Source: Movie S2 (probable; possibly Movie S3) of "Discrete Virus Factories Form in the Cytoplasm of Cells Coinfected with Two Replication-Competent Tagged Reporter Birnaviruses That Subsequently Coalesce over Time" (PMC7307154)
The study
The authors tag the VP1 polymerase of infectious bursal disease virus (IBDV, strain PBG98), follow the cytoplasmic virus factories in chicken DF-1 fibroblasts, and test the role of the cytoskeleton.

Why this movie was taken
It is one of the live recordings of single infected cells. Cells were transfected with GFP1-10 and, 24 h later, infected with PBG98-VP1-GFP11 at an MOI of 1. Green appears where the two GFP parts join on VP1, and is used as the marker of virus factories; the nucleus and cell outline are not labelled. One panel, confocal; the methods give 10 z-sections every 4 min unless otherwise stated. No clock is printed. Scale bar 10 µm. Unsure: the file has no descriptive caption. By file order and length it is probably the untreated cell filmed from 22 to 25 h after infection, but it could be the cell given nocodazole (depolymerises microtubules) from 2 h and filmed from 20 to 22 h.

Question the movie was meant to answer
How do the green foci behave over time in a living infected cell, in position, number, size and contact with one another?

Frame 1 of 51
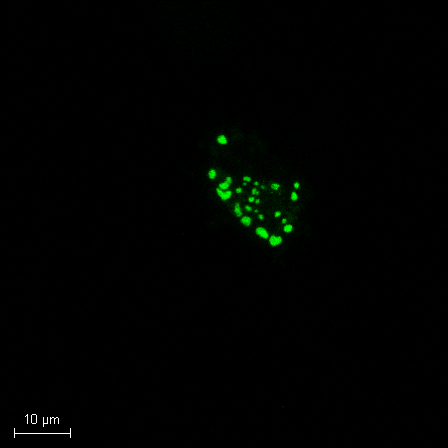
This chicken fibroblast is well into IBDV infection and has already concentrated the viral polymerase into about 25 separate cytoplasmic foci. IBDV has a two-segment double-stranded RNA genome, which VP1 copies. In other work, VP1 is found with the genome and the scaffold protein VP3 in ribonucleoprotein complexes, and these gather in factories that concentrate the materials for replication and probably assembly. Here the virus supplies VP1 carrying the small GFP11 strand and the cell supplies GFP1-10, so a focus marks where tagged VP1 has accumulated, not RNA synthesis itself.

The foci differ in size. The largest, around 2 µm across, lie mainly along the outer margins of the cluster, while many submicron ones sit between them. Only a faint haze surrounds them, so most detectable VP1 is condensed. Some large foci are lobed or curved and nearly touch their neighbours, which could reflect fusion under way, tethering or simply overlap in depth. The sparse area between the lone focus and the main group may hold the unlabelled nucleus.

The recording can test whether factories travel, merge, split or stay put. Microtubules could carry them or constrain their encounters, but it is uncertain whether this cell is untreated or in nocodazole, so motion alone cannot settle that role.

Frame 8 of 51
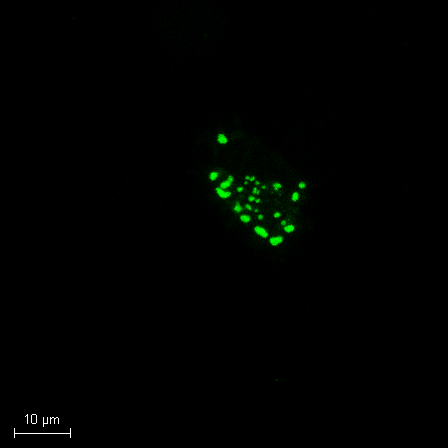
Over this interval, about 28 min if the 4 min spacing holds, the factories mostly keep their places and individual identities. Nearly every focus can be matched to its earlier self, and most shift by only 0.2 to 0.3 µm, so whatever confines them (probably crowded cytoplasm, membranes or cytoskeleton) allows jostling but little long-range travel. The clearest mover is a small factory on the side opposite the lone focus, which moves about 1 µm away from its neighbour, mostly in the last two frames.

The large curved factories still lie side by side without coalescing, which weakens the idea that they were caught mid-fusion. They may sit at different depths, or their material may resist merging. Shapes do change: the lobed factory at the far tip lengthens, and a rounder one nearby becomes oval, so they may be deformable, though rotation could look similar. One small lobed focus near the presumed nucleus gradually resolves into two, either a split or a touching pair that turned or separated.

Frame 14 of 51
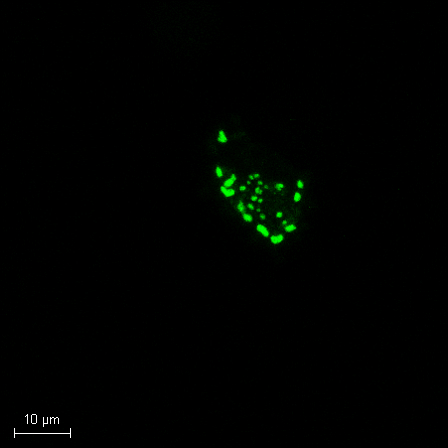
Over roughly 24 min, if the spacing is 4 min, the array of factories deforms as a whole while its members stay individual. Factories along the margin nearest the curved pair shift inward, by 0.7 to 1.2 µm at the pair and its outer neighbour, the central ones follow by 0.4 to 0.5 µm, and those near the tip move least. The lone factory does not join this sideways shift, so stage drift cannot explain it. Such coordinated, graded displacement suggests that the surrounding cytoplasm carries them, perhaps as one side of the cell retracts, rather than motors hauling each one; the unlabelled cell edge leaves this unproven. The small factory that had moved away on the opposite side is back near its starting place within two frames, so that excursion was reversible.

Several marginal factories also become narrower and longer, including the lone one and its nearest neighbour. This supports deformable bodies squeezed by their surroundings, though rotation remains possible.

Proximity still does not produce clear fusion. The curved pair remains distinct. Two factories along the same margin become linked by a dimmer bridge midway and are still bridged at the end, but each keeps its own body. The small pair near the presumed nucleus remains two.

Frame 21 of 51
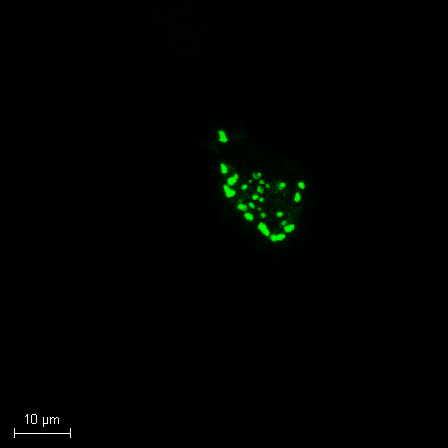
The curved pair makes its first clear contact in this interval and then comes apart again. Around frames 18 and 19 the two factories are joined at their outer ends by a bright neck, but by the end the neck has dimmed and two bodies are distinct. A second association also ends: the bridge between the two factories below the pair, in place for about nine frames (roughly 36 min), fades as one of them changes from lying lengthwise to lying crosswise. Contact between these factories can therefore be prolonged and still reverse, although overlap in depth could mimic a brief neck.

The factories also keep changing shape, as expected of pliable bodies held in a crowded cytoplasm. The factory at the far tip flattens late from a compact lobed body into a bar nearly 3 µm long, leaving almost no gap to its elongated neighbour, yet a boundary remains.

The graded inward shift continues: the factory nearest the lone one moves about 1 µm, the central ones about 0.3 µm, and the opposite margin barely moves. This fits continued slow deformation of the cell better than motor-driven runs. The small pair near the presumed nucleus draws closer and forms an arc, so its earlier separation was probably a loose, reversible association rather than a clean split.

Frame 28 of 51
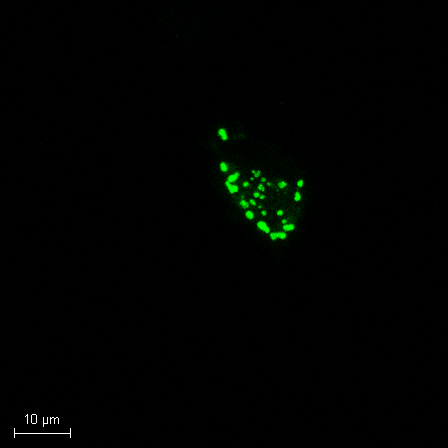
The virus factories move together as an array this time and keep their identities. Most shift about 0.4 µm along the long axis toward the lone factory, which itself moves about as far, while those on the opposite margin lag, so whole-cell movement explains this better than transport of each one. Against that background, the lower member of the curved pair moves roughly 0.5 µm inward and extends a narrow end up to its partner. From about midway the two touch again, but a cleft persists.

Two factories stretch into two-lobed bodies. The bar at the tip develops a waist by mid-interval and neither splits nor rounds up. The lone factory is drawn out to almost 3 µm with a deep waist just before the end, then shortens again by the last frame, so near-division can reverse. A freely flowing micron-sized droplet would normally round up within minutes. In other work, factories carrying this same tag regained most of their fluorescence about 2.5 min after bleaching and dissolved in 1,6-hexanediol at 16 h after infection (PMC8941928), so a liquid interior is likely. The lasting irregular shapes are therefore probably due to outside restraint, slow relaxation of the surface or several subunits held together, unless the material has stiffened by this time. The arc near the presumed nucleus opens into a V with one speck nearly detached, supporting the idea of a loose cluster. No completed fusion or fission of large factories is visible.

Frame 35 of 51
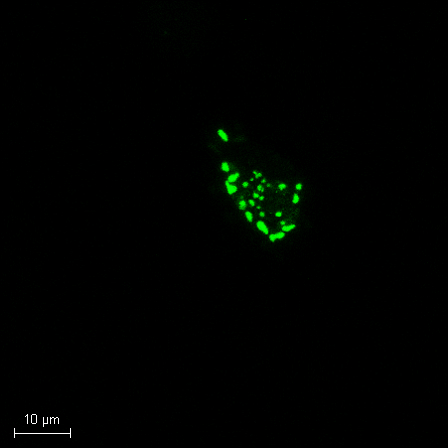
The virus factories again change shape without changing number, and the cytoplasm around them appears to deform locally. The two factories on the margin opposite the curved pair move about 0.5 µm toward the tip, mostly in the second half of the interval, while the curved pair and the lone factory stay nearly fixed. Stage drift would move them all equally, so this is more likely local cell-shape change.

At the tip, the two-lobed factory and its neighbour tilt the same way, and the neighbour stretches from a stubby body into a thinner bar. One oval marginal factory elongates along the margin, and the lone one changes from lobed to rod-like. Similar reshaping at the edge suggests squeezing by the surrounding cytoplasm or cortex, though rotation in depth could contribute.

The specks near the presumed nucleus gather again into an irregular cluster, supporting reversible association. The curved pair remains pressed together with a visible boundary, so even prolonged contact has not produced clear coalescence.

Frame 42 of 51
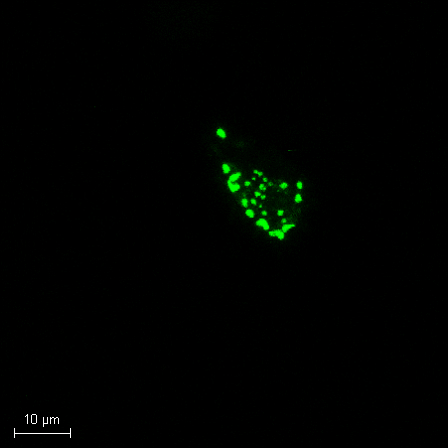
Two factories at the tip come into contact in this interval: the gap between the two-lobed factory and the neighbouring bar closes by about frames 37 and 38 and stays bridged, although the bridge remains dimmer than either body. The two-lobed factory also reverses its tilt, mostly late, its larger lobe swinging outward while a thinner, ragged lobe remains on the other side; the ragged edge may reflect movement during the scan.

The main group of factories shifts together by about 0.3 to 0.5 µm, away from the margin holding the curved pair, while the lone factory moves about 0.4 µm on a diverging course. Stage drift cannot make them diverge, so the cell is probably still deforming slowly around its factories, though independent movement of the lone one is possible.

The lone factory shortens from a rod to a compact oval by mid-interval, and an elongated marginal factory becomes rounder. Their earlier stretching was therefore reversible, as expected if local squeezing eased, although turning in depth would look alike. The largest marginal factory bends into an elbow. The curved pair now forms a nearly continuous C along its outer side, but the inner cleft persists, so contact has tightened without clear coalescence. The cluster near the presumed nucleus rearranges into two touching specks.

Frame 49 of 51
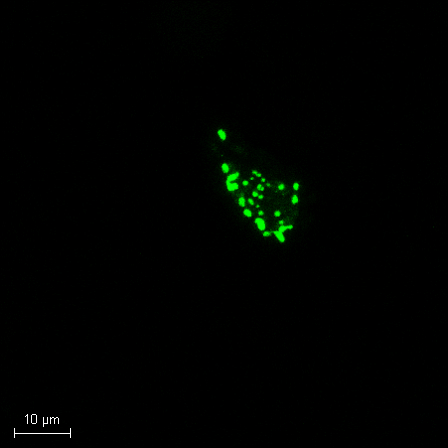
The two-lobed factory at the tip is being pulled apart while its larger lobe tightens its contact with the neighbouring bar, the closest this cell has come to splitting and merging. The waist thins from early in the interval, and the lobes' centres move from about 1.4 to 2.5 µm apart, leaving a faint strand between them. The larger lobe straightens into a rod; its bridge to the bar, already present at the start, brightens mostly from about midway until rod and bar form a continuous Y. Neither event is proven: the strand means fission is incomplete, and the Y could be contact or overlap in depth. The large lobes may be subunits that change partners, as the small cluster seems to do.

The main group drifts back toward the curved pair's margin, by about 0.6 µm on the far side but only 0.3 µm at the pair, consistent with the cell narrowing. The faint haze between the lone factory and the group also draws in at its outer edge, which supports this. The marginal elbow compacts into an oval. The lone factory lengthens midway and has shortened again by the end, so shape changes remain reversible. The curved pair keeps its inner cleft, so prolonged contact still does not ensure coalescence.

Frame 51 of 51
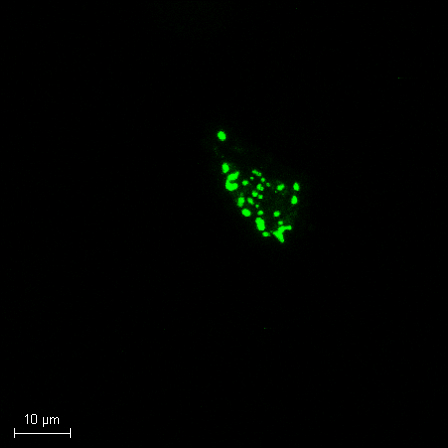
The factory junction at the tip thickens over these last two intervals, about 8 min at 4 min spacing, making a merger more plausible. The rod and bar now share a broad base and the notch between them has partly filled. Meanwhile the strand to the small lobe thins to an isolated speck, so that lobe now looks almost detached, and the large marginal factory beside it has changed from oval to a longer body reaching close to it. This fits material being exchanged between partners, but overlap in depth remains possible and the recording ends before the joined body rounds up.

The curved pair reads as one smooth C, continuous along its outer side, although its inner cleft stays open. It may be joined at one end without relaxing, as expected of viscous or restrained material. The lone factory shortens again, and most others move 0.2 µm or less.

Across the movie, most factories stay confined and distinct while reshaping reversibly; close contacts are common, but clear fusion is rare and slow at best. The small central factories have meanwhile gained about 40% in VP1 signal, while the faint haze has not risen, so tagged polymerase is probably still accumulating in them; the largest are too bright for the display to show a similar gain. Without a confirmed treatment, this cannot establish what microtubules contribute.

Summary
In this fibroblast, tagged IBDV polymerase VP1 is concentrated in about 25 cytoplasmic factories, probably holding the viral genome and VP3 as reported in other work. GFP1-10 supplied by the cell makes VP1 visible, but does not report RNA synthesis. Over about 200 min (if frames are 4 min apart), most factories keep their identities, and the small ones slowly gain VP1 signal. Between 0 and 52 min, those near the curved pair's margin move inward while the tip region moves less, suggesting that a deforming cytoplasm carries them. From about 52 to 164 min, large factories bend, lengthen and shorten. The curved pair joins briefly, separates, then rejoins and tightens into a C; a bridged marginal pair comes apart; the lone factory is stretched into two lobes and recovers; small specks near the presumed nucleus regroup. The two-lobed tip factory touches a neighbouring bar from about 144 min. From about 164 to 200 min it nearly loses one lobe as the other joins that bar in a Y. The factories therefore behave as deformable bodies that are slow to relax, held by surroundings that allow jostling but little travel. What confines them is not visible.

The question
The movie answers this partly. Position: from frame 1 to 51 the factories shift about 0.2 to 2.6 µm, largely as a graded group, with no long directed runs. Number: it stays near 25, without a clear rise or fall. Size: large and small factories persist; the small central ones gain about 40% in signal and somewhat in apparent area, while the largest change mainly in shape and are too bright in this display for growth to be judged. Contact: neighbours often touch without merging, and some contacts reverse (the curved pair at frames 18 to 22, a marginal pair at frames 11 to 20). The curved pair forms a lasting C by frames 42 to 51, with its inner cleft open. The best candidates for fusion and fission are at the tip (contact from frames 37 to 38, separation from frame 42), but both are incomplete and overlap in depth is possible. Another live recording of the same study shows what completed fusion looks like: small neighbours merge and become round, and the factories end fewer and rounder. That cell's treatment is not confirmed either, so the role of microtubules remains unanswered here.

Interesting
1. The largest factories lie along the outer margins, with small ones between them. Growth, fusion or retention may differ by region. The pattern is clear here, but this is one cell and its edge is unlabelled. Labelling membrane, nucleus and actin in many cells, from early infection, would test it.

2. Small factories survive beside large ones for about three hours and even brighten, so large ones are not visibly draining them. Local supply of new VP1, slow exchange between factories or physical barriers could explain this; the persistence and brightening are fairly certain, the cause is not. In other work, factories with this tag recovered quickly after bleaching at 16 h after infection (PMC8941928), which argues against a solid interior, though they may stiffen later. Photobleaching whole and half factories at this later stage would separate exchange from internal mobility. An independent VP3 or RNA label would check whether the GFP tag changes their behaviour.

3. The tip factory appears to swap partners, one lobe leaving as the other joins the bar, and the small specks regroup too. Fusion and fission of IBDV factories have been reported (PMC10218678), but large factories may also be assemblies of semi-independent subunits. I am moderately unsure because of depth overlap. Faster, finer three-dimensional imaging, with one lobe photoconverted, would show whether material really mixes.

